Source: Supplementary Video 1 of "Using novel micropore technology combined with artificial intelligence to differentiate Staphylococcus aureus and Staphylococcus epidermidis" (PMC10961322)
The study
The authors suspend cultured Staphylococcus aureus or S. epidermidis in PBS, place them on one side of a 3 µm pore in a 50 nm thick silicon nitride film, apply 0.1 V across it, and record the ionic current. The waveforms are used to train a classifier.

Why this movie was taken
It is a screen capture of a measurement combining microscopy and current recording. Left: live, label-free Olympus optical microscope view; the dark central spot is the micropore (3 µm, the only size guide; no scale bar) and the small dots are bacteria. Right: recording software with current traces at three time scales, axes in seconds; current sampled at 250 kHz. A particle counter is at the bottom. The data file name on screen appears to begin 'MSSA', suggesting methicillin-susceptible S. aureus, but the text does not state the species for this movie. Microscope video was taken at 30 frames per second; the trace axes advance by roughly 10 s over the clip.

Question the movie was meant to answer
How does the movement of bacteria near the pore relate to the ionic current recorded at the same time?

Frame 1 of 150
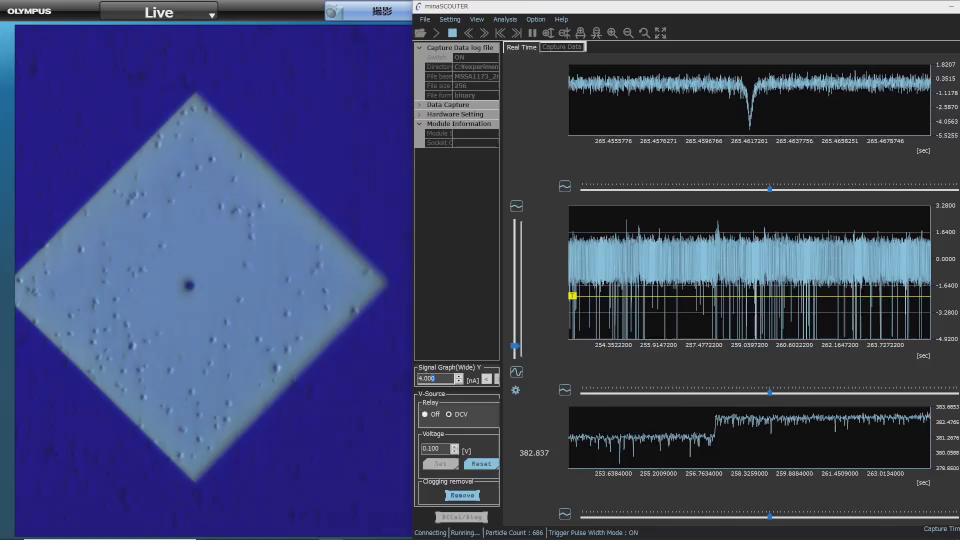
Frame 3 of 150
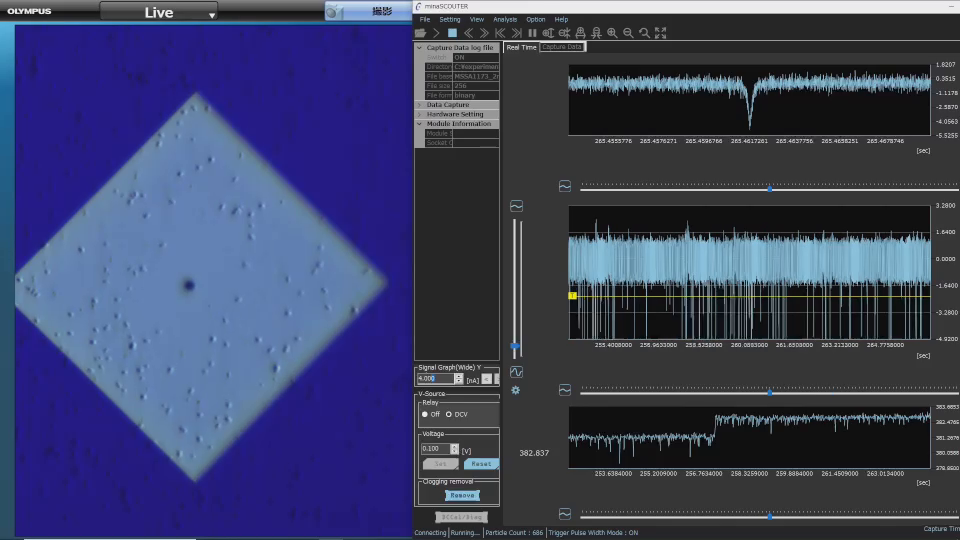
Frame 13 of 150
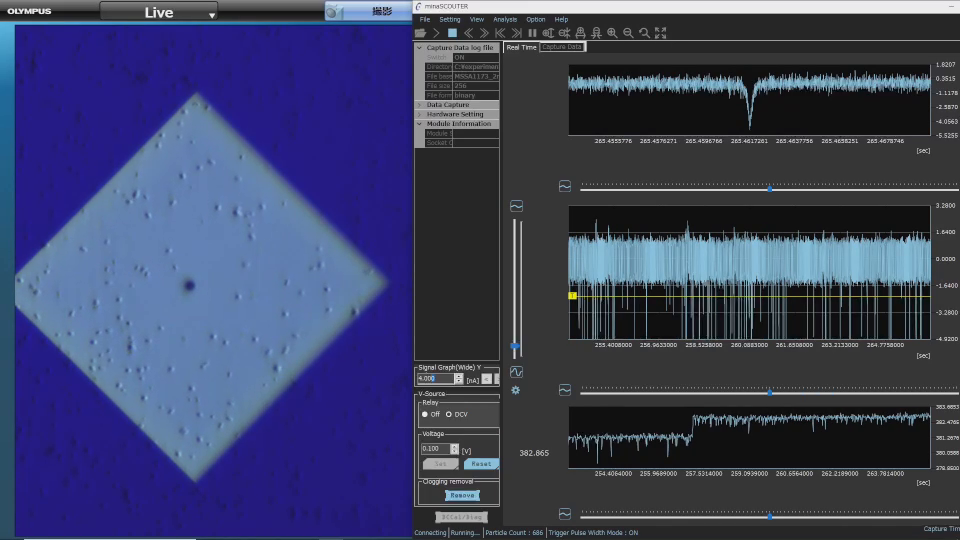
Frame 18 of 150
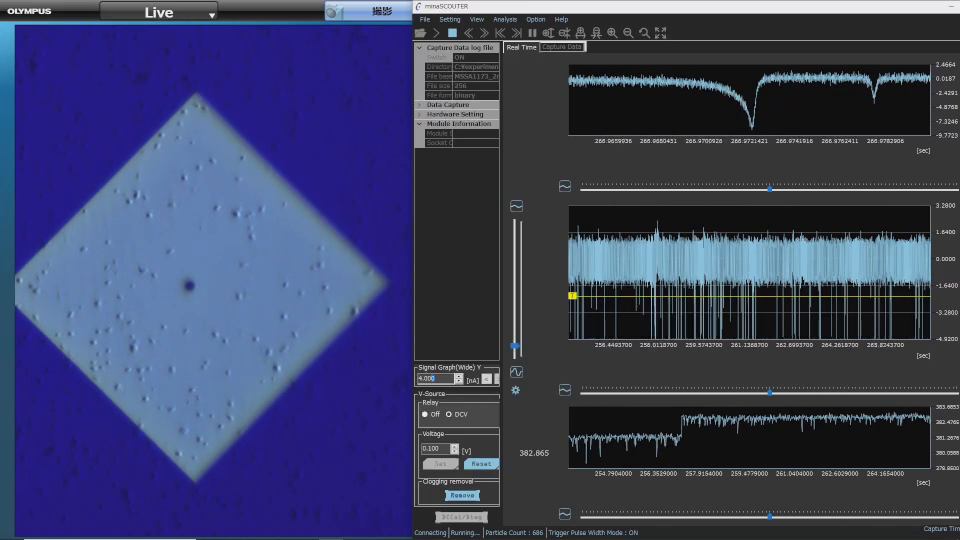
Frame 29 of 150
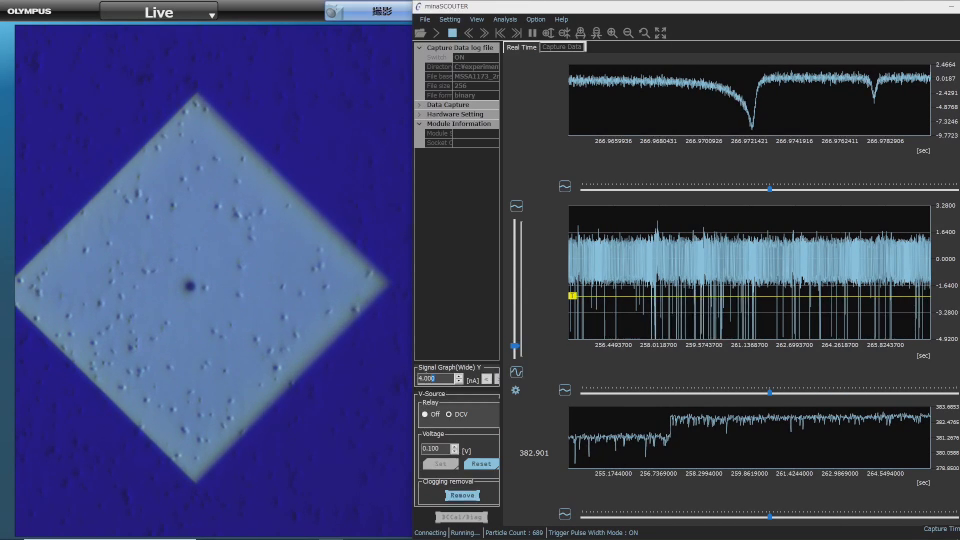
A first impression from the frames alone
Cocci appear to cross the pore roughly ten times faster than electrophoresis at 0.1 V should allow, which points to pressure-driven flow through the pore. Frames: the narrowest pulses have a core of about 1 ms, and by eye a half-depth width of about 0.3-0.5 ms on an axis ticked every 2.05 ms. Established physics: in a very thin 3 µm orifice the small-particle signal has a half-depth length of about 2 µm, and the central field at 0.1 V is about 20-30 kV/m. Inference: the implied speed is about 4-6 mm/s, so the mobility would have to be about 2e-7 m2/Vs. Bacteria in saline are usually nearer 1e-8, which would give pulses of several milliseconds. Electroosmosis is also too weak, and along a negative film it would oppose negative cells. A pressure of only about 20 Pa, or roughly 2 mm of liquid level difference, would give this speed. Flow near a no-slip film is weak, so the field could still move film-bound cells while flow sweeps them through the mouth. This revises the notes' leaning toward electrophoresis as the force for the crossing itself. It also means pulse width, which a classifier may use, could carry fluid level as well as species.

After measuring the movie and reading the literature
Bacteria cross the pore faster than voltage allows
In this one recording all 24 measured crossings of a 3 µm hole by bacteria were at least five times, and typically 9 to 30 times, quicker than the 0.1 V field should allow, so something else, most likely an unnoticed flow of liquid, helps carry the cells through.

No recording at zero volts, reversed voltage or changed liquid level exists here, so the cause stays inferred. What can be tested is whether the electric field alone explains how fast cells cross. It does not.

The device is meant to draw negatively charged staphylococci through a 3 µm hole with 0.1 V and read each cell from its current dip. I digitised 24 distinct dips from this one recording. All 24 are narrower than 1 ms at half depth: 0.19 to 0.61 ms, median 0.35 ms. Their depths fit the 5.7 nA calculated for a 1 µm sphere, so these are whole cells in roughly the expected field.

In so thin a film, half the signal comes from about 2 µm of travel. The paper's own mobility, 1e-8 m2/Vs, predicts 10.6 ms; its zeta potentials allow about 2e-8 at most. Even at that limit and near the rim, 24 of 24 dips are at least five times too short; the median is 9 to 30 times too short, depending on the assumptions.

A second test uses the movie itself. Nineteen cells were tracked along the film into the pore. If their approach were purely electrophoretic, 19 of 19 predict a crossing longer than the longest dip. This is weaker for the fastest cells: near the rim, four come within twofold.

Electroosmosis should oppose these cells, and my estimate of dielectrophoresis is negligible. Bulk flow remains. A head of 1.5 to 4.7 mm of water would suffice, and unequal chamber volumes make this plausible. Evaporation or channel relaxation would look the same.

Several measurements do not favour flow. The approach fits 1/r^2 better than the 1/r^4 expected of a cell held at fixed height in flow over a wall in 13 of 19 tracks. Eleven of 19 tracks imply mobilities above 2e-8, which neither simple picture predicts. Image contrast, a weak proxy for height, does not track approach speed. Eleven of 24 dips have slow entry and fast exit, unlike simple axial flow.

The paper plots the narrow dips but derives no speed and credits electric forces, using a diffusion constant about 2000 times too large for a coccus. Competition between pressure and electrokinetics is already measured in tunable pores (PMC5727177). What is new is its likely presence, unacknowledged, in this bacterial device. Whether it differs between chips or reaches the classifier is untested.

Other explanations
1. Electrophoresis alone: needs 1.7-2.9e-7 m2/Vs for a 0.37 ms pulse, a zeta of about -230 to -400 mV (Smoluchowski), against about -25 mV measured in ultrapure water. About 5%. Voltage scaling not testable.
2. Electroosmosis: opposes negative cells at a negative film and is of order 0.2-0.5 mm/s against 4-11 mm/s needed; opposition is stated for a similar pore in PMC4985646. About 2%.
3. Off-axis passage: shortens the electrophoretic width about 1.7-fold, leaving at least a 5-fold gap for 24 of 24 pulses. A contributor.
4. Wrong time axis (the Fig. 4c legend says 250,000 points per minute): Methods say 250 kHz, and event stamps advance at a plausible playback rate. About 3%. There is no independent clock in the movie.
5. Dielectrophoresis: hand estimate of order 10 µm/s. Negligible.
6. Partial entries or debris: depths match whole cells; 19 cells tracked in while the counter rose by 20, though single arrivals were not matched to single pulses. About 3%.
7. Flow from evaporation, channel relaxation or membrane deformation instead of liquid level: not separable here; included in the 75% for bulk flow.

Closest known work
Nearest: PMC5727177 (opened, passages). It measures pulse duration against voltage and pressure in tunable pores and includes convection, at -108 to 186 Pa. Same: tens of pascals compete with electrokinetic motion. Differs: nanoparticles, conical elastic pores, deliberate pressure. Left as new: evidence that an unpressurised, nominally electrophoretic thin-pore bacterial device shows crossings too fast for electrophoresis.
PMC5727063 (opened, in part): E. coli and B. subtilis, 3 µm pores in 40 nm film; treats width as electrophoretic time of flight. Makes the assumption questioned here.
PMC8016366 (opened, passages): capture theory; says pressure flow also captures particles independently of charge.
PMC12385063 (opened, passages): review; 1/duration combines electrophoretic, electroosmotic and pressure terms.
PMC4985646 (opened, passages): electroosmosis opposes electrophoresis of negative particles in a low-aspect micropore.
PMC9386262 (opened, passages): bacteria in a 2.56 µm SiN pore, said to be electrophoretically driven.
PMC8393547 (opened, passages): yeast micropore; no pressure test in the passages read.
Ten searches found no test of hidden flow in such bacterial classifiers; much of the pore-physics literature is outside this open collection.

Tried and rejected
Loose tracking: the 3.3 µm mask edge trapped tracks and mixed cells; replaced by backward tracking. Approach law: 1/r^2 best in 11 of 19, 1/r^4 best in 6, 1/r best in 2; does not decide between field and flow. Contrast as a height proxy: no correlation. Off-axis geometry: too weak. Matching arrivals to individual pulses: not attempted, as the display shows only some events. The first count had 22 events (frames 108 and 112 were one event); the 273.82 s window was added for 24. Scale assumes a 100 µm film side (from Fig. 1b); the alternative 0.29 µm/px halves sink strengths and widens the mismatch.

